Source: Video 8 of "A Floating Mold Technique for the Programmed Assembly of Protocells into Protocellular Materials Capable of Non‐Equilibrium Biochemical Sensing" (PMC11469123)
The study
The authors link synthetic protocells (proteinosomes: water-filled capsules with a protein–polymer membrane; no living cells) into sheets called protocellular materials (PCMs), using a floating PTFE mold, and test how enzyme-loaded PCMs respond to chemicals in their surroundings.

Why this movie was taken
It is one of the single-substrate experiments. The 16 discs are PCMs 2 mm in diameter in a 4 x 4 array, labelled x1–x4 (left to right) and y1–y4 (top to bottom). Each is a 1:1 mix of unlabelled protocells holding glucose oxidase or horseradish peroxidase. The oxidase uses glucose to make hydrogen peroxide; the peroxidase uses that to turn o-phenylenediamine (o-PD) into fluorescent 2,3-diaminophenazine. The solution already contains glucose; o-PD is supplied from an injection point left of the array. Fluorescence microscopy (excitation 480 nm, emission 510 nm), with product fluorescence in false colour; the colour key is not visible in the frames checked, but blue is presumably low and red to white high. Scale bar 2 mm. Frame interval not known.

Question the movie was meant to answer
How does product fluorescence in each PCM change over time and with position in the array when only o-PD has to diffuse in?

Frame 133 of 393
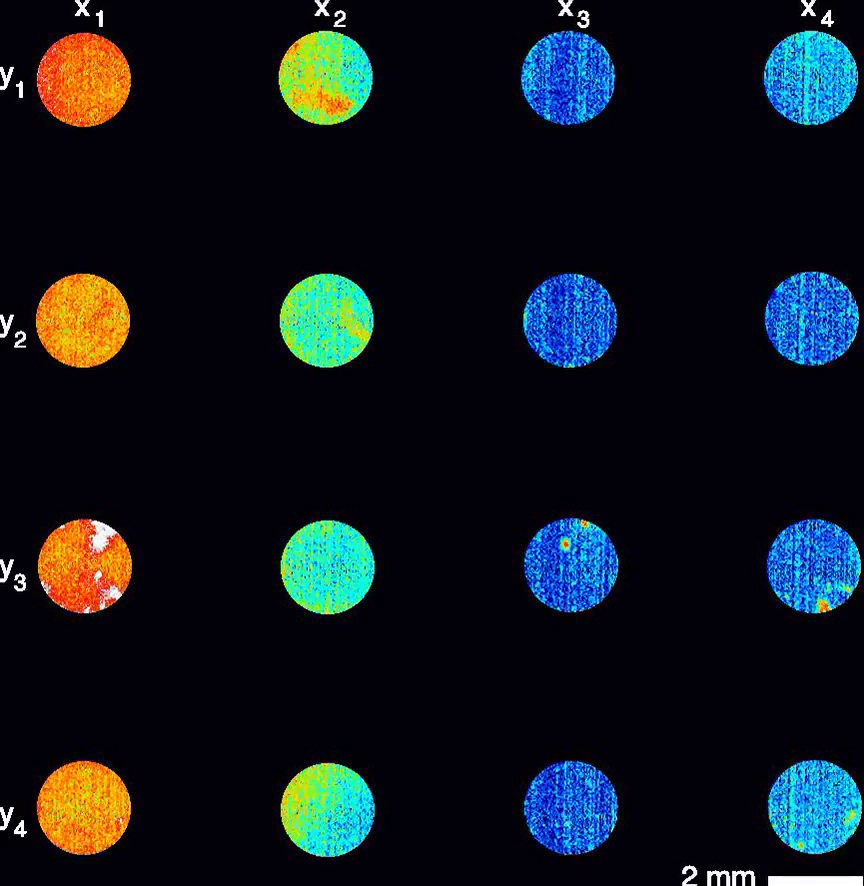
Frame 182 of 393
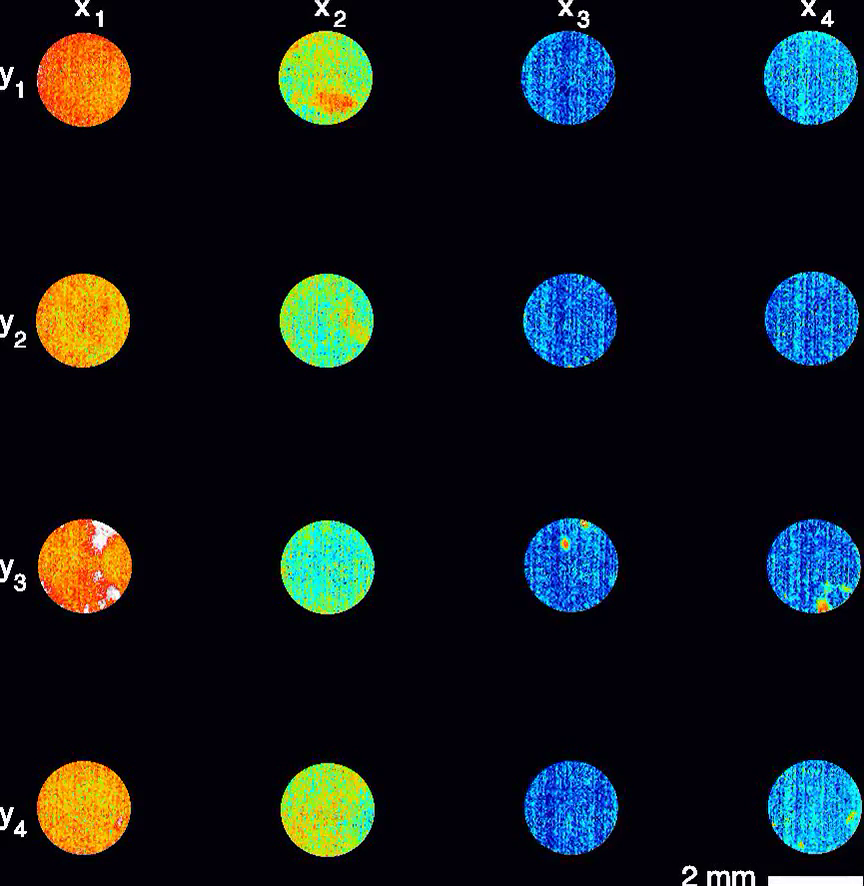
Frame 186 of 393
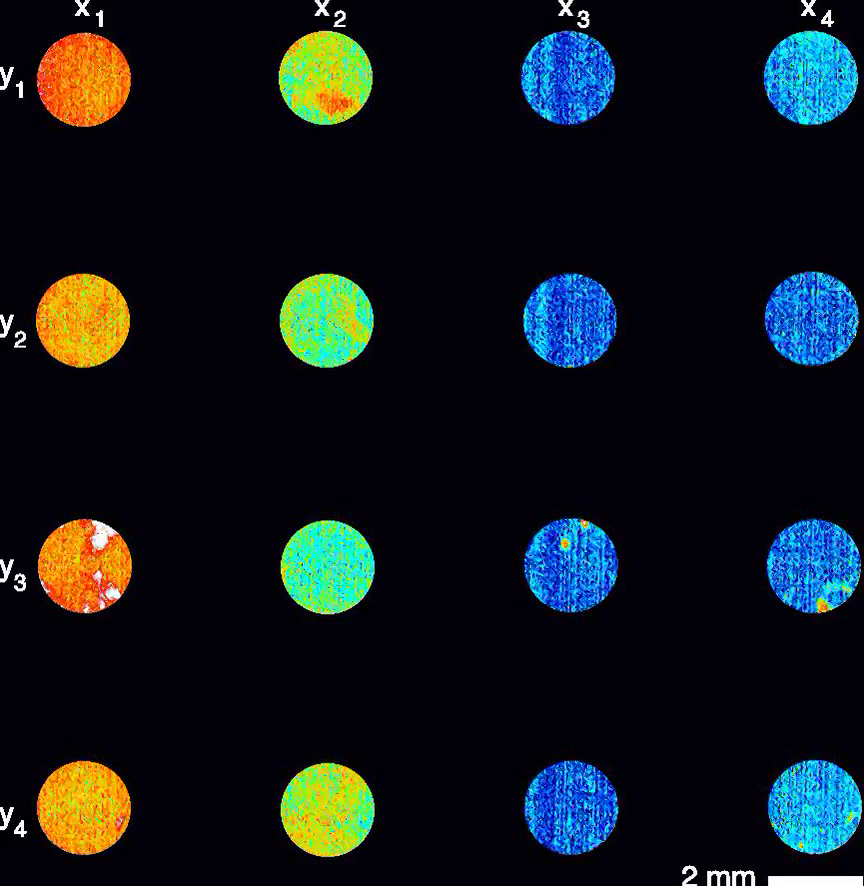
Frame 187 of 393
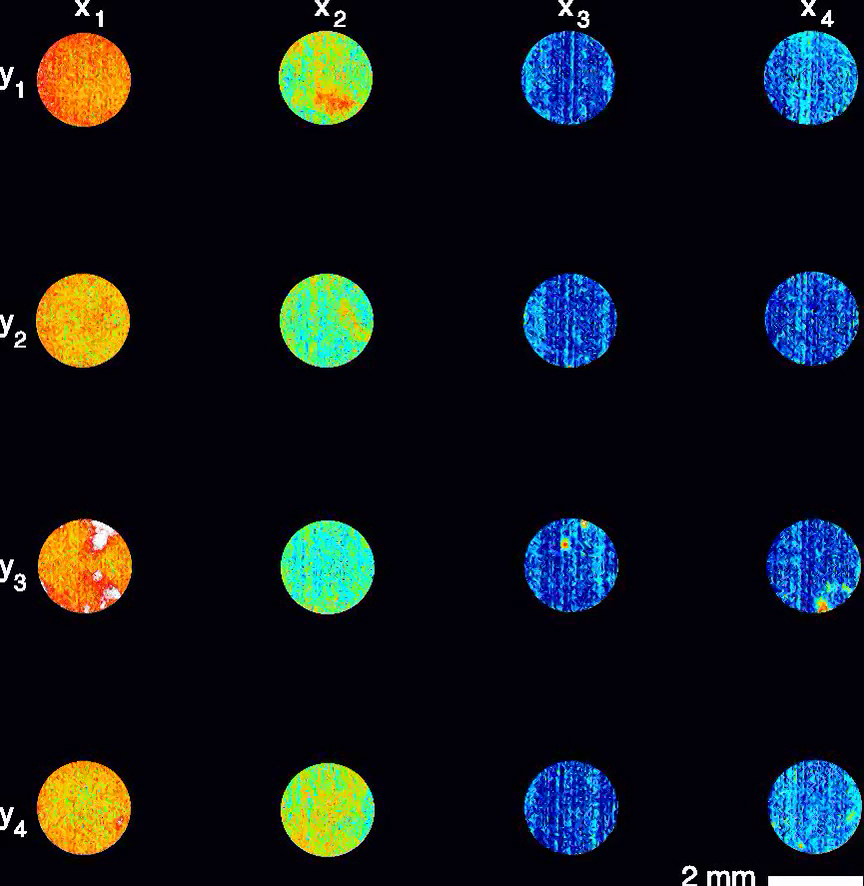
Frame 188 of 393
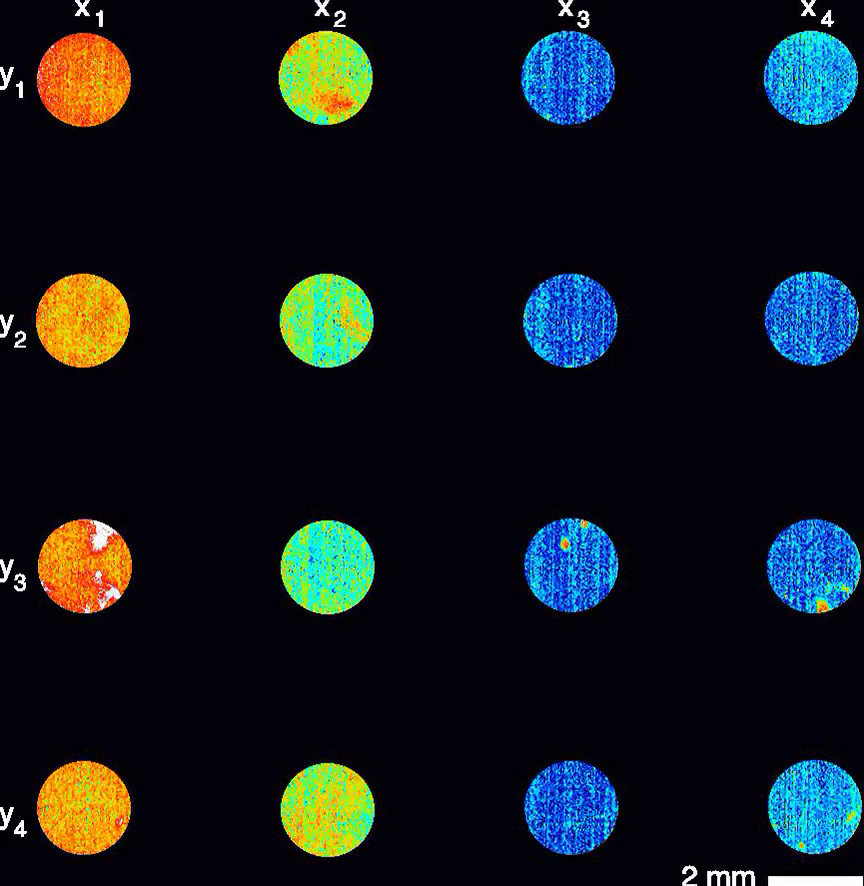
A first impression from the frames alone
Row patterns of x2 and x3 are inverse: outer x2 discs give the most product, but middle x3 discs respond most. Frames: x2y2 and x2y3 start first yet plateau below the later x2y1 and x2y4. In x3 the order flips: x3y2 and x3y3 rise most, x3y1 weakly, and x3y4, next to the strong x2y4, barely at all. Inference: a weakly converting x2 disc may let more o-PD through, while a strong one screens the disc behind it. The pattern also argues against x3 simply taking up product leaked from its nearest x2 neighbour, since x3y4 should then gain most. Source geometry favouring the middle rows explains x3 alone, but not the low x2y2 and x2y3.

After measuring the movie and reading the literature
Inverse column patterns mix early and late stages
In one array the second column ends brightest at its edge rows while the faint third column responds most in its middle rows, but the second column itself began middle-first, so the mirror pattern compares an early stage with a late one and does not by itself show that strong discs shade those behind them.

The first reader saw that the second column (x2) ends brightest in its edge rows while the third (x3) responds most in its middle rows, and proposed that strong x2 discs screen the x3 discs behind them. The decisive tests, removing or swapping discs and repeating this condition, cannot be run on the available movies.

The x2 half is plainly there: onset frames for y1-y4 are 78, 52, 56, 90 and peaks 0.72, 0.62, 0.53, 0.77. The x3 half is small. After subtracting the falling x4 disc of each row, x3 gains 0.05, 0.09, 0.08, 0.02 (SD about 0.01). The paper plots x3 flat after manual baselining and says it did not turn on. Whether the rise is local synthesis or stray product cannot be settled, because the surrounding signal was set to zero.

The inverse depends on which moment of x2 is used. Late x3 matches x2's pattern around frames 71-90 (r +0.92 to +1.00) and opposes its late pattern (r -0.88 to -0.98). With four rows in one array, neither is strong (permutation p 0.04-0.17). Middle rows lead in 3 of 3 responding columns of this movie, and the source lies midway between y2 and y3. The simplest reading is that x3 at the end resembles x2 at its start.

The edge-row excess in x2 appears in 4 of 4 movies, including S7, where no front exists. It therefore does not need screening or a front; its cause is untested.

Evidence cuts both ways. Against screening, x2 and x3 rows rise together in 3 of 3 other movies, though under different substrates. Against my arrival reading, middle rows of x3 lead in only 1 of 3 movies with a front; in S6 and S9 edge rows lead, perhaps because glucose reaches them round the edge, as the authors suggest. A simple reactive-sink model produced the inverse in 0 of 20 equal-disc sets and 1 of 12 sets with stronger edge rows. In it, deleting x2y4 nearly doubles x3y4, so depletion is plausible, but tripling x2y4 lowers x3y4 only to 0.74-0.94.

Figure S14 and Table S4 already hold the x2 ordering and show that mainly x2y4 stands out. Downstream depletion is stated by the authors and known in layered protocell materials (PMC9448809). What remains is a faint, unreported x3 ordering in one array. I put the early-versus-late reading at about 50%, and row-by-row screening as the main cause at about 15%.

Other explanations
Row-by-row screening by x2 (first reader), about 15% as main cause. For: inverse rows here (1 of 1 array in this condition); in the model, deleting x2y4 raises x3y4 1.75-2.0 fold (2 of 2 parameter sets). Against: tripling x2y4 lowers x3y4 only to 0.74-0.94 (2 of 2 sets), too little for a near-flat x3y4; x2 and x3 rows rise together in 3 of 3 other movies; late x3 matches early x2. The removal or swap test cannot be run here. General upstream depletion is likely and stated by the authors.
Chance disc-to-disc variation, about 20%. For: n = 4, permutation p 0.04-0.17 for either sign; uneven starting patches in x1y3, x2y1, x2y2; x2y4 stands out in Figure S14; the authors baselined x3 to flat. Against: the x2 pattern recurs in 4 of 4 movies, so chance would concern mainly x3.
Released product, bulk fluorescence or illumination drift making the x3 rise, about 15%. For: x3 rises while x1 falls; surroundings were set to zero, so bulk dye cannot be read. Against: x3y4 beside bright x2y4 gains least; x4 discs fall; left side of x3 brightens more. The first reader's argument excludes simple nearest-neighbour leakage only, not general spread or flow.

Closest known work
Nearest: PMC11469123 (source; opened). Same: this experiment's x2 timing and rates; edge rows stronger, and downstream depletion, in sister experiments. Differs: says x3 did not respond and makes no x2-x3 row comparison. Left as new: only a faint, row-ordered x3 rise in one array.
PMC9448809 (opened): GOx/HRP/catalase protocell modules in concentric hydrogels; downstream reactions deplete H2O2 before inner layers. Same: position along a reaction-diffusion path limits output. Differs: layered tube, no disc array.
PMC5196434 (not opened; abstract): GOx-HRP kinetics, H2O2 well mixed; no array. Searches 19, 20, 21, 25, 26 gave no paper on inverse row patterns in protocell arrays.

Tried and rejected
Absolute x3 values alone: rejected, x4 drifts down and the frame flickers. The x2-x3 correlation as evidence of screening: rejected, its sign depends on the time chosen in x2, and n = 4 gives permutation p 0.04-0.17. Repeat in S6, S7, S9: sign reversed in 3 of 3. Central-source arrival as a general rule for x3: rejected, holds in 1 of 3 movies with a front. Equal-disc geometry alone as full explanation: inverse in 0 of 20 model sets; with a 1.5-fold edge gain 1 of 12. Model limits: 2D, effective diffusion, no flow, no oxygen limit. The paper's fitted glucose D of 9.1e-8 m2/s is far above the established molecular value (about 6e-10), which suggests flow. Reading product between discs: impossible, background set to zero.

